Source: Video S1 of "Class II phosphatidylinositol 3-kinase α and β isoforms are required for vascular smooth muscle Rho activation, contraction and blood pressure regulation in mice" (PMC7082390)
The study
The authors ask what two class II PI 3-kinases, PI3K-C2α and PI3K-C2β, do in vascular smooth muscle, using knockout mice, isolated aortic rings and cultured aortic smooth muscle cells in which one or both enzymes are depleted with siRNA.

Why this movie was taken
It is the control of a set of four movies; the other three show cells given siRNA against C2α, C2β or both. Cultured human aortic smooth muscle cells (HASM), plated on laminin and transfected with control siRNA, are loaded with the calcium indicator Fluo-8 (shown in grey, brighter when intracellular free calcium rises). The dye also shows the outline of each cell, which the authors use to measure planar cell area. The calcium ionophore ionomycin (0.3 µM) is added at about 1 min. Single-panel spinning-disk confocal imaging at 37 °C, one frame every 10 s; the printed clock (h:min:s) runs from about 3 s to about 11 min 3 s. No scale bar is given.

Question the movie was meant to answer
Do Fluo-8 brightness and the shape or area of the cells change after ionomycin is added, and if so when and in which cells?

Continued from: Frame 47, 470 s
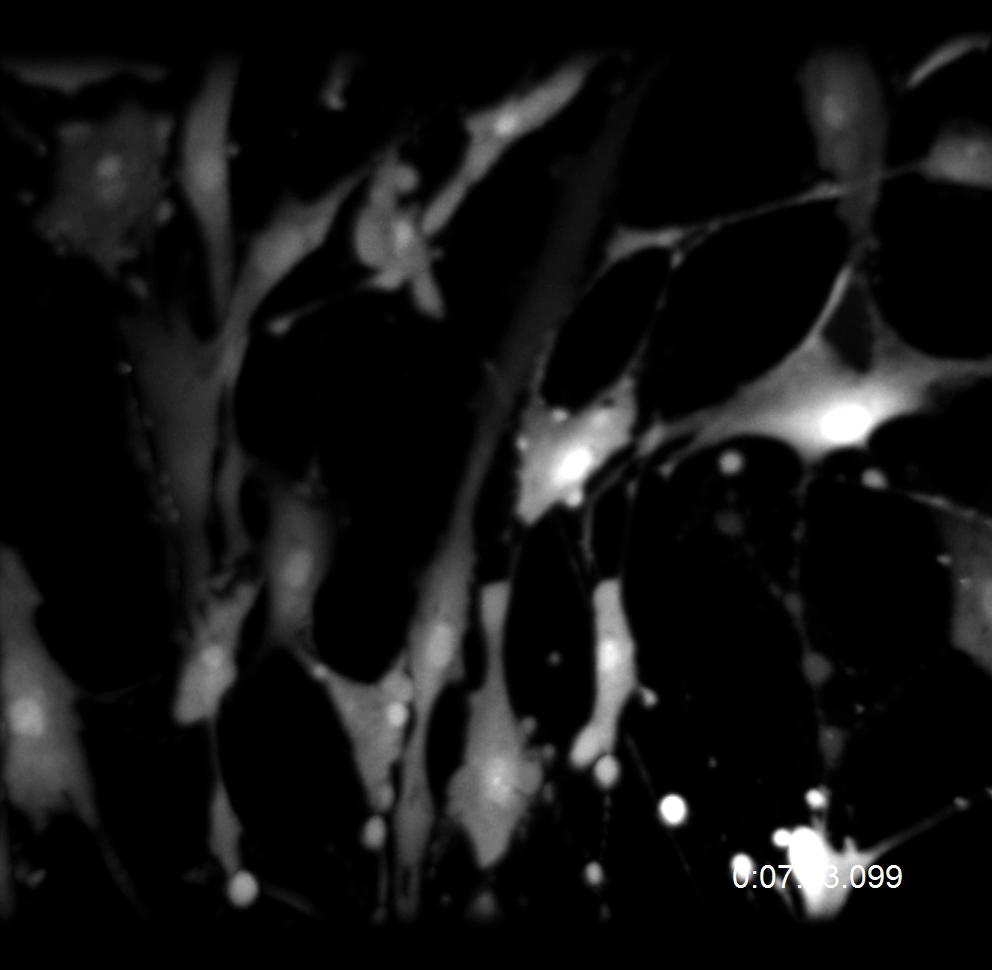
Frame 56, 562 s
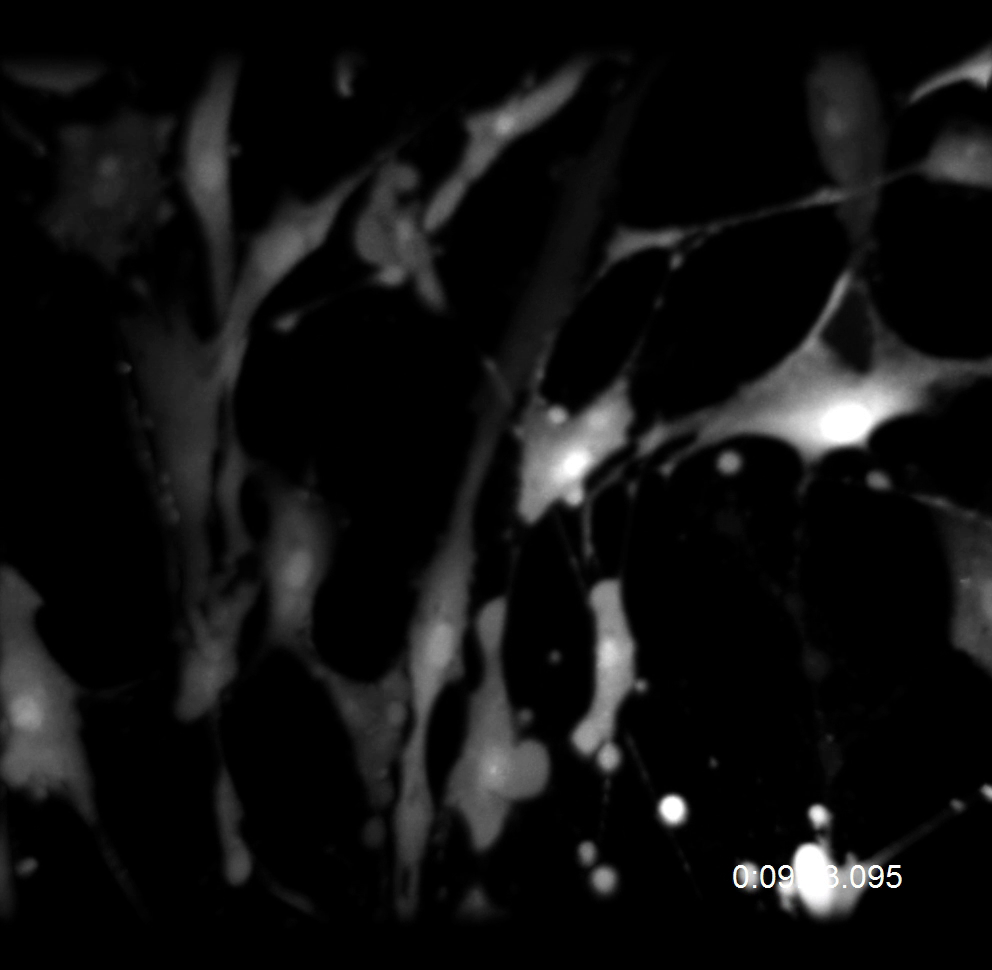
Contraction is slowing in most cells, but pressure inside the broad cell near the lower edge is now bulging its membrane outward. The ragged knobs on its right flank give way to one large, smooth, dye-filled lobe that grows throughout the interval, while the cell's upper end rounds and its tail keeps drawing up. This strengthens the bleb reading: myosin tension probably drives cytoplasm through a weakened or detached cortex. In other cells blebs usually retract within a minute or two as a cortex reforms beneath the membrane and contracts (PMC4632591); no retraction is visible here yet, nor in the older lobe on the upper-middle spindle cell.

The left-edge cell continues pulling in both ends, and beads below the central-lower spindle cell move inward, so fibres remain under tension.

Fluo-8 loss is increasingly selective. The forked cell and the small triangular cell with its beads fade together to about a third of their pre-ionomycin signal, and the branched cell's beads nearly disappear. The central-lower spindle loses only about a seventh, and the brightest-nucleus cell's cytoplasm does not fade. Membrane leakage is plausible, since clearing calcium should return cells to baseline, as in the upper-left cells with transient signals, and not far below it. The long, faint cell still holds.

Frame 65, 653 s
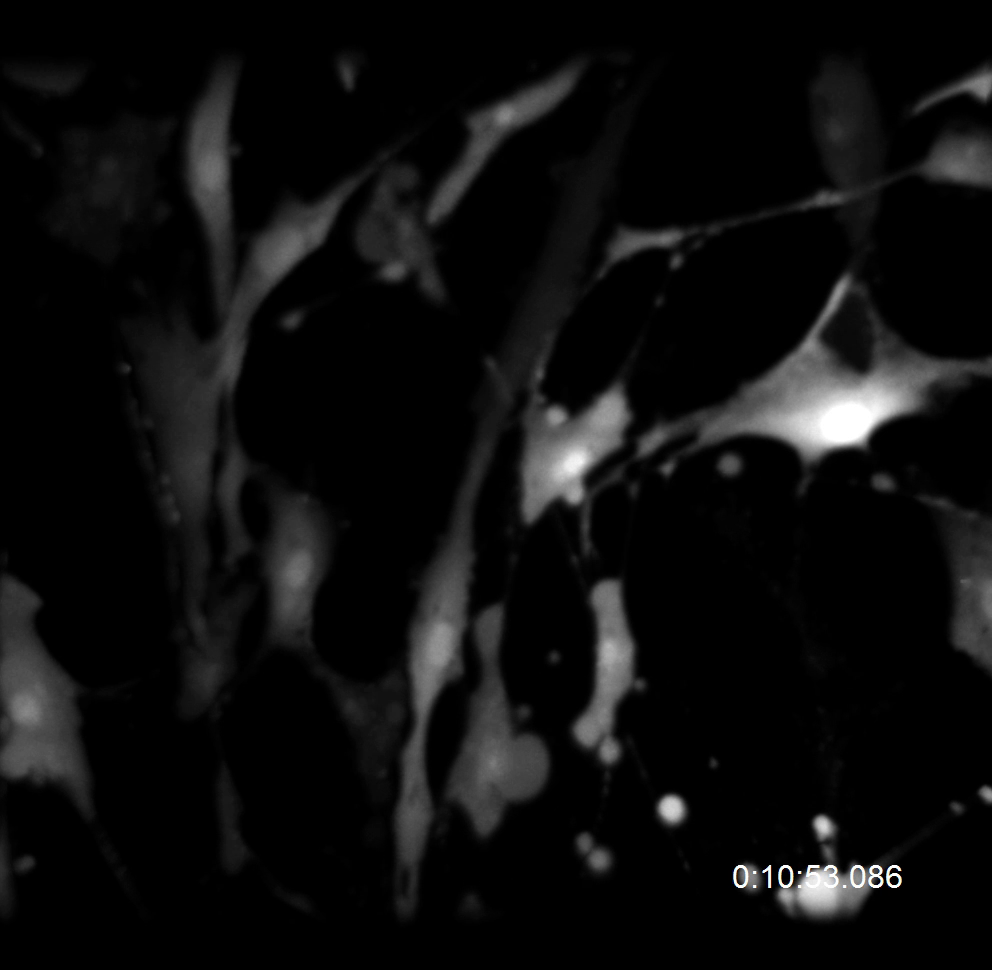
Contraction has nearly run its course: the contracted cells hold their shortened shapes without relaxing as Fluo-8 falls. Persistent myosin activity could hold them, but cells whose adhesions have gone may simply be unable to respread. Residual pulling remains: the broad cell near the lower edge draws its tail up slightly, the left-edge cell's lower margin still retreats, and beads below the central-lower spindle cell creep toward it.

The broad cell's bleb enlarges a little, then stalls without retracting, so pressure may have equalised while cortical actin fails to rebuild beneath the membrane. At lower right, the very bright cell's tall, rounded part abruptly shrinks and dims between about 573 and 593 s, perhaps a bleb or the cell itself losing contents.

Fluo-8 nearly vanishes from the forked cell, the small triangular cell and the branched cell's remnants, at about a tenth of the pre-ionomycin signal, and falls to about half of it in the broad upper-left cell, below what calcium clearance alone would readily explain; dye leakage is more likely there. The upper-left cells with transient signals stay level and spread, which rules out bleaching on that scale. The brightest-nucleus cell and the long, faint cell keep their shape and elevated signal, so control cells respond unevenly to the end.

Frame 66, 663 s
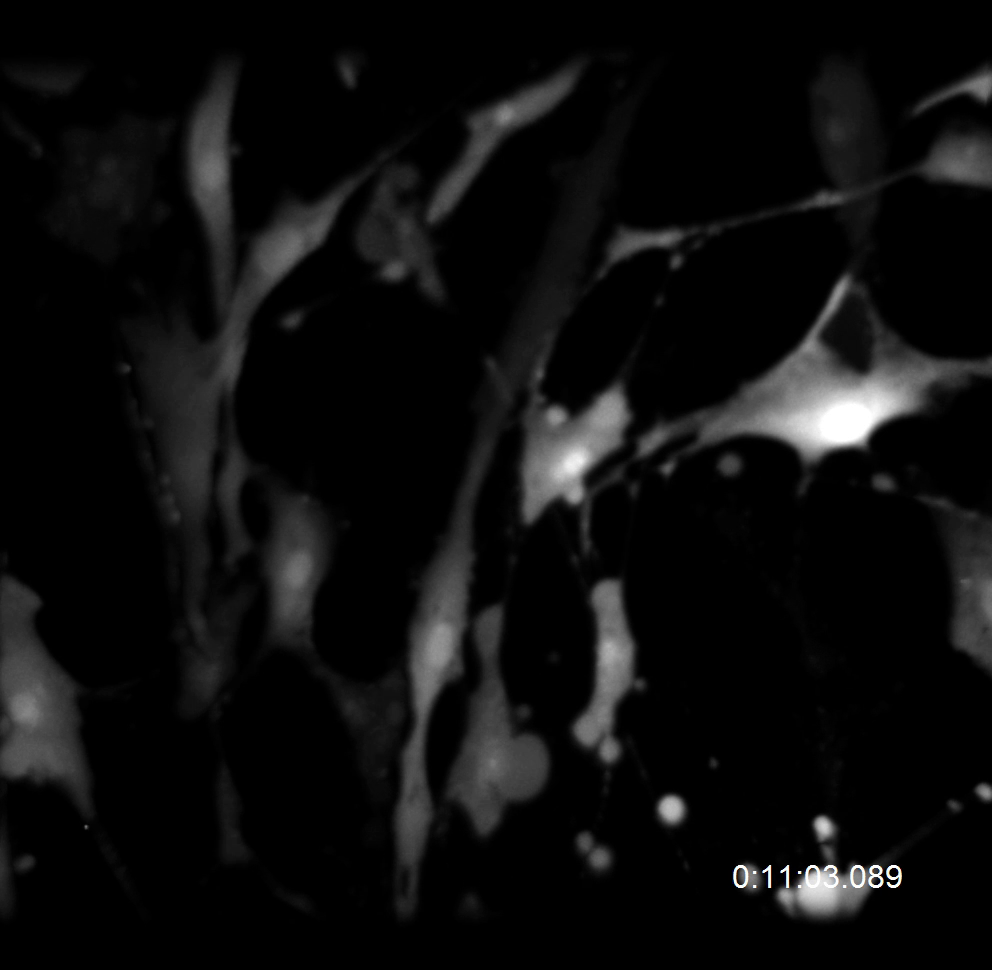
The system does not visibly change over these last 10 s: the contracted cells neither shorten measurably nor relax, and Fluo-8 shows no new rise. The bleb on the broad cell near the lower edge keeps its size, ten minutes after ionomycin, so cortical actin has still not pulled it back. One small, detached-looking bead beside the central-lower spindle cell dims further, consistent with continued dye loss from a fragment, though drift out of focus is possible.

Over the whole movie, most control cells raised calcium within 10 to 20 s of ionomycin and then divided. Cells with a transient signal recovered within about two to four minutes and kept their shape. Most cells with a sustained signal shortened, after a lag that varied from under a minute to several minutes, and kept shortening as Fluo-8 later fell. That pattern fits sustained calcium starting contraction and a slower process, possibly Rho kinase restraining myosin phosphatase, maintaining it. Two cells with a sustained signal did not shorten, so calcium was not sufficient. Blebbing and dye loss suggest injury also contributed to some shape changes. Whether the C2 enzymes are needed can only be judged against the knockdown movies.

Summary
Smooth muscle contracts when calcium, through calmodulin, activates myosin light chain kinase; Rho kinase can prolong the force by restraining myosin phosphatase. Calcium and shape held steady until ionomycin was added at 53 s. Fluo-8 then rose within 10 to 20 s in most cells, unevenly, while outlines held. The cells then divided. Several upper-left cells and one at the right edge gave a transient that fell most of the way back within two to four minutes, and kept their shape. Most cells with a sustained signal shortened: the branched cell from about 100 to 125 s, then the upper-middle spindle, broad upper-left and forked cells, and later the left-edge cell. The branched cell's web collapsed into beads by about 243 s, probably as adhesions failed. Shortening began while Fluo-8 was high and continued as it later fell, which fits calcium starting contraction and a slower process, possibly Rho kinase, sustaining it, though neither myosin nor Rho was imaged. Bleb-like lobes grew from about 343 s, and several cells later lost nearly all signal, suggesting injury. By 663 s contraction had largely stopped without relaxation.

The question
Fluo-8 and cell shape both change after ionomycin, in that order. Most cells have brightened by 73 s. Comparing 3 s with 143 s shows the calcium response with only local retraction; 313 s and 563 s show widespread shortening, and 663 s shows it persisting. The upper-left cells with transient signals brighten and recover without shortening. The long, faint cell and the brightest-nucleus cell keep raised signals and their shape. The movie answers clearly on timing and on which cells respond, but only partly on amount: compaction, clipped bright regions and dye loss distort Fluo-8, and late fading could make cell area look falsely small. Bleaching is a lesser problem, since the recovered cells stay nearly level to the end. It cannot show what C2α or C2β does without the knockdown movies. In the double-knockdown movie Fluo-8 rises quickly and most outlines hold, but the field falls to about 60% of its peak by 3 min, whereas this control is still near its peak; calcium duration should therefore be matched before comparing shapes.

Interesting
1. How long calcium stays up predicts shortening better than whether it rises. Five cells with transient signals kept their shape, while at least eight with sustained signals shortened, and the signals diverged before most shapes did. Compaction may exaggerate the split, and the brightest-nucleus and long, faint cells, sustained yet spread, show that calcium is not sufficient; weaker contractile machinery or stronger adhesions are guesses. A ratiometric dye with traction force microscopy, then staining the same cells for phosphorylated myosin and vinculin, would test this.

2. Dye loss is selective. The forked and small triangular cells retract, then fall to about a tenth of their resting signal, and the broad upper-left cell to about half, whereas the central-lower spindle shortens and keeps about two thirds. Membranes may tear or become leaky under tension or calcium overload. I am fairly confident of leakage, less of its cause. Propidium iodide plus a calcium-insensitive dye, with and without blebbistatin, would test it.

3. The bleb on the broad cell near the lower edge grows, then stalls without retracting through 663 s, although blebs in other cells usually retract over 1 to 2 min (PMC4632591). Cortical actin may fail to rebuild, perhaps through calpain cleavage of membrane-cortex linkers. The stall is clear, the mechanism speculative. Imaging LifeAct and ezrin with a calpain or Rho kinase inhibitor would test it.

